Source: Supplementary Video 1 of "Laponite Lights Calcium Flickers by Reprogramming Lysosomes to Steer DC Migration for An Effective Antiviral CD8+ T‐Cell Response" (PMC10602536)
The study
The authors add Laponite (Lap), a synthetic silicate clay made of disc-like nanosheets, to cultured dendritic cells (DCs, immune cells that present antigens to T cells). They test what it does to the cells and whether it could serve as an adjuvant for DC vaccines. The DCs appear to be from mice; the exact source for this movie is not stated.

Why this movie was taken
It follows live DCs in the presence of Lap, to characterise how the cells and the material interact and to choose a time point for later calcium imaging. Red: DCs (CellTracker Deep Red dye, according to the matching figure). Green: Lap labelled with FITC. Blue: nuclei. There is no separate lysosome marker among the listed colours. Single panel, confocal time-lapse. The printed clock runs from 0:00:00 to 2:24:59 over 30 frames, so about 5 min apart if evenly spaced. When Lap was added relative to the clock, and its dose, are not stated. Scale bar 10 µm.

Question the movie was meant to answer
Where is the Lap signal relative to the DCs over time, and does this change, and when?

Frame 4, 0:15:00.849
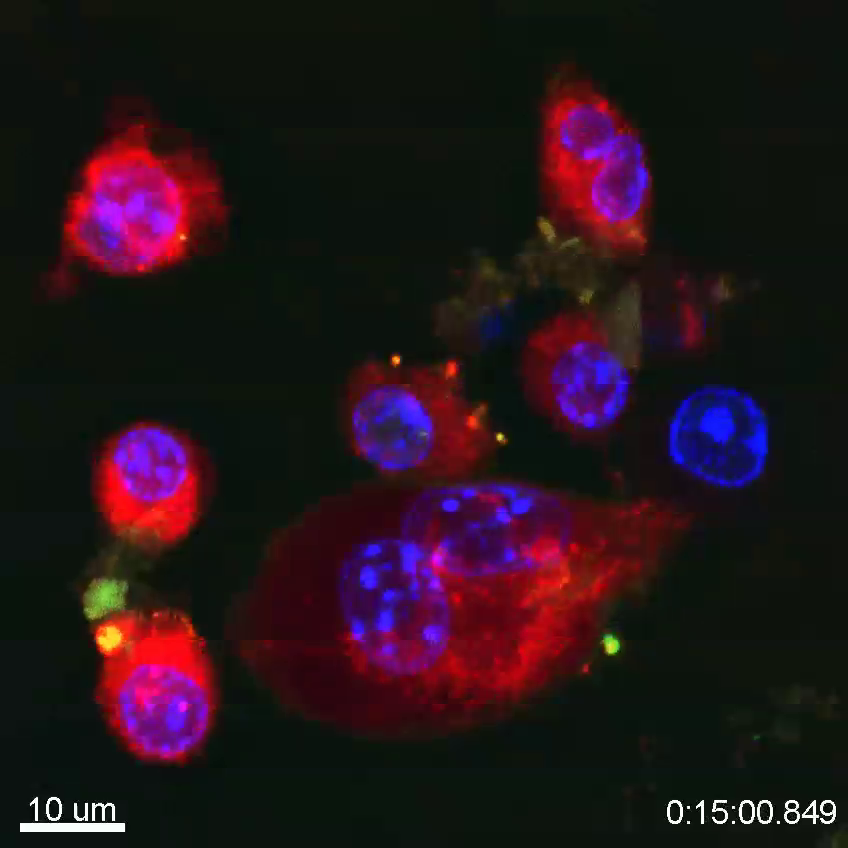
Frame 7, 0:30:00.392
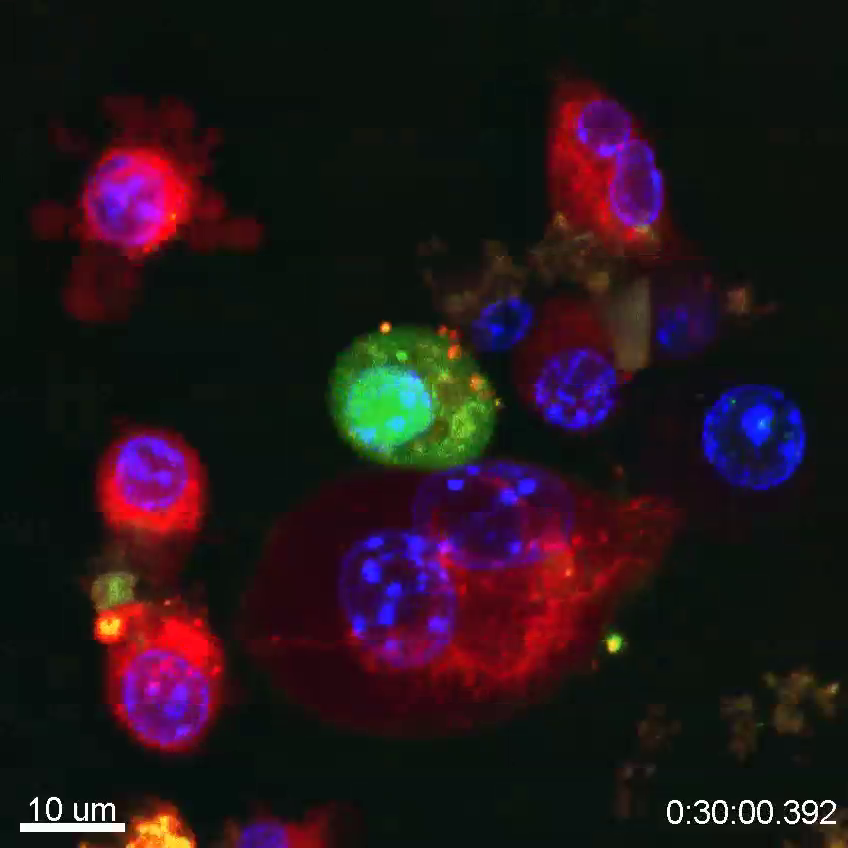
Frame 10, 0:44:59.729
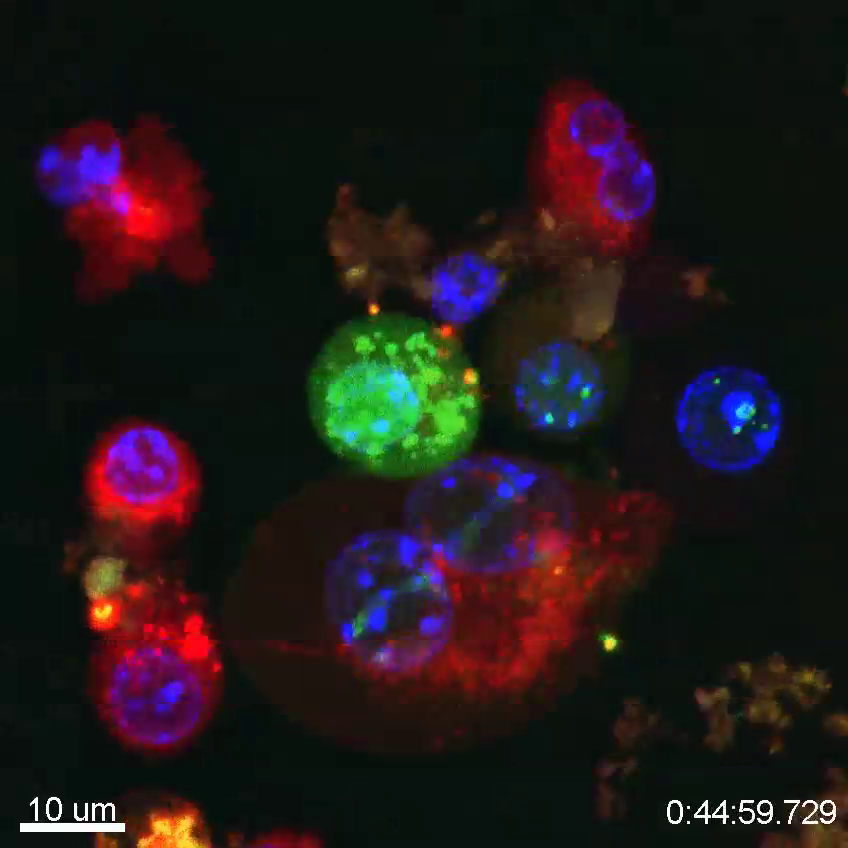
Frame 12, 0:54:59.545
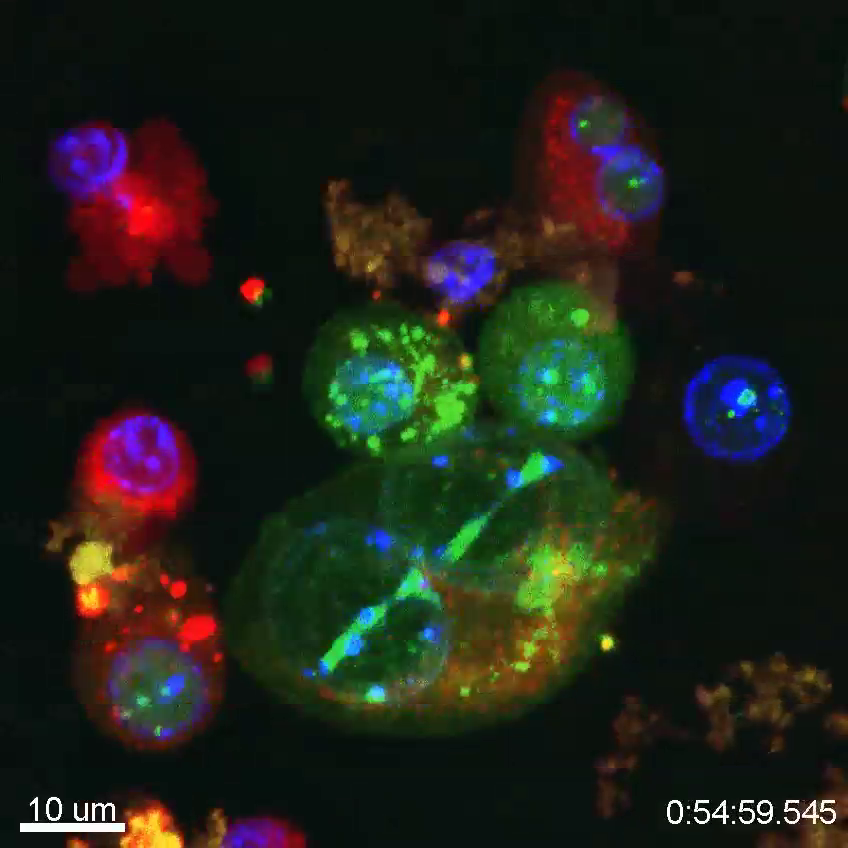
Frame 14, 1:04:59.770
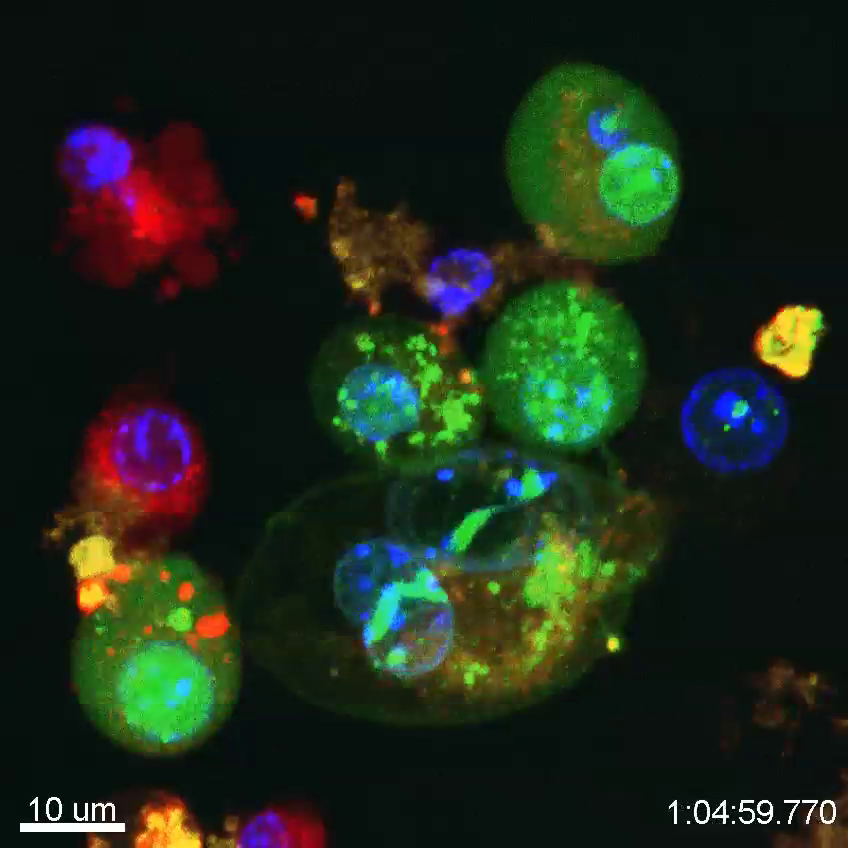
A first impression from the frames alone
FITC repeatedly lights the nucleus before the cytoplasm. Frames: in these DCs, nuclear haze or foci appear at or before clear cytoplasmic filling, often by about 5-10 min (first DC 0:15 versus 0:25; two-lobed DC 0:55 versus 1:00). Established: a probe entering through the plasma membrane crosses the cytoplasm first, so nucleus-first signal implies strong nuclear binding or a change in brightness. Intact 25 nm sheets exceed the usual passive pore limit. Inference: the visible species may be a small FITC-bearing fragment, or freed FITC, that binds basic nuclear proteins. Alternatively, the nuclear envelope may fail very early. If so, FITC is not a faithful marker of Laponite position after damage, which bears directly on the movie's question.

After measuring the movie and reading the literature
Green clay label builds up in leaky nuclei
In five of six compact dendritic cells given green-labelled clay, green became brighter in the nucleus than in the cytoplasm as it first appeared, but where the timing could be read it appeared in both within the same 5-minute frame, so the movie shows nuclear build-up, probably in leaking cells, rather than proven nucleus-first arrival.

The controls that would identify the green species (free dye, a death marker, silicon mapping, an import reporter, faster frames) do not exist for this movie. What follows separates what is seen from what is guessed.

Seen: in five of six compact dendritic cells, green rises more in the nucleus than around it from the first positive frame. The ratio is 2.6 to 7.2 at onset and 1.3 to 2.4 three frames later. Blue light does not bleed into green, and nothing saturates. The sixth cell, a blebbing one with a condensed nucleus, does the opposite: cytoplasm +9, nucleus +5, despite one bright nuclear spot. The large spread cell shows a weak excess and bright nuclear strands.

Not shown: that the nucleus comes first. In three of five timed cells the cytoplasm rises in the same frame even far from the nucleus; in two the change is too small to separate from blur. In the large cell the far cytoplasm and nuclei rise together. The nuclear lead changes from five of five to three of five cells with the threshold chosen. Diffusion across a cell should take seconds, against five minutes per frame, so the movie could not order these events. Early envelope failure is not needed.

The best explanation is leak and bind: a diffusible green species enters, spreads, and is held in the nucleus. Four of five cells enlarge by 15-21% soon after onset, and the fifth is contaminated by neighbours; red falls in all five, steeply in only two. Red also fades from frame 1, so leakage and bleaching are mixed. Cells look darker than medium beforehand, but red display may cause part of that.

That the species is small or freed label is inference. Sheets are about 28 nm and aggregates 184 nm in medium. Lysosomal lysate breaks Laponite down to silicates (Table S1). Rhodamine-labelled Laponite lies outside the dark centre of the one cell shown in Fig S9. Damage-dependent entry of clay, or brightening of dye already inside, remain possible. Nothing here says what opened the cells.

The source prints the green nucleus in Fig 3a but describes mainly lysosomal uptake, using a separate stain. No free-dye control is described in the supplement text. The nearest paper opened shows loose dye misleading nanoparticle localisation. What is left as new is narrow: this label, in these cells, in one movie. The other movies cannot test it.

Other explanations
1. True nucleus-first arrival or early nuclear-envelope failure. For: haze seen first by eye in the first cell, order undecided in 2 of 5. Against: same-frame cytoplasm in 3 of 5 and in the large cell; nuclear outlines stay sharp. No import reporter. 0.1.
2. Intact sheets bind basic nuclear proteins after damage. For: -38.5 mV in water, and cells do look leaky. Against: size, smooth haze, paper TEM in vesicles. No silicon map. 0.15.
3. Dye already inside the cell brightens after release from acidic vesicles. For: FITC is pH-sensitive (established); lysosomal leakage is reported in the source. Against: few green granules before filling. Not excluded. 0.15 as main source.
4. Display artefact. Nuclear excess: 0.03. Apparent time lead: likely in large part a threshold effect, since the lead count changes 5/5, 4/5, 3/5, 4/5 with threshold.
5. What opened the cells (Lap, imaging light, prior damage) is untested; this is separate from 1-4.

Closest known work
Nearest opened: PMC3188558, labile dye from labelled nanoparticles spreads through cells while bound dye stays in vesicles; same artefact class, but rhodamine particles in A549 cells, no breach, no nuclear time course. PMC5333355 (opened): FITC peptide at the yeast nucleus within 1 min, before membrane failure; same early nuclear look, different probe and cell. PMC8720079 (opened): size-graded dextran influx in dying L929 cells; no nanoparticles. PMC10602536 (source, opened): same frames, read as lysosomal uptake. PMC3479067 (abstract only): silica particles in A549 cytoplasm. Left as new: only that FITC-Laponite label builds up in nuclei of filling DCs in this movie (5 of 6 compact cells). No report found in title/abstract searches.

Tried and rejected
Watershed masks fragmented nuclei; one script failed; large-cell mask unusable f4-12, fixed boxes used. Blue bleed rejected. Plain DNA-like staining not supported. Strict order rejected or undecided by radial profiles. My first draft claimed a clear cytoplasmic rise in 4 of 5 and left out the top-left cell; corrected to 3 of 5, and the top-left cell counted as a counterexample. "Loss of red at filling" narrowed to 2 of 5 steep. Cell-mask areas are rough: the mask includes green fill and neighbours.

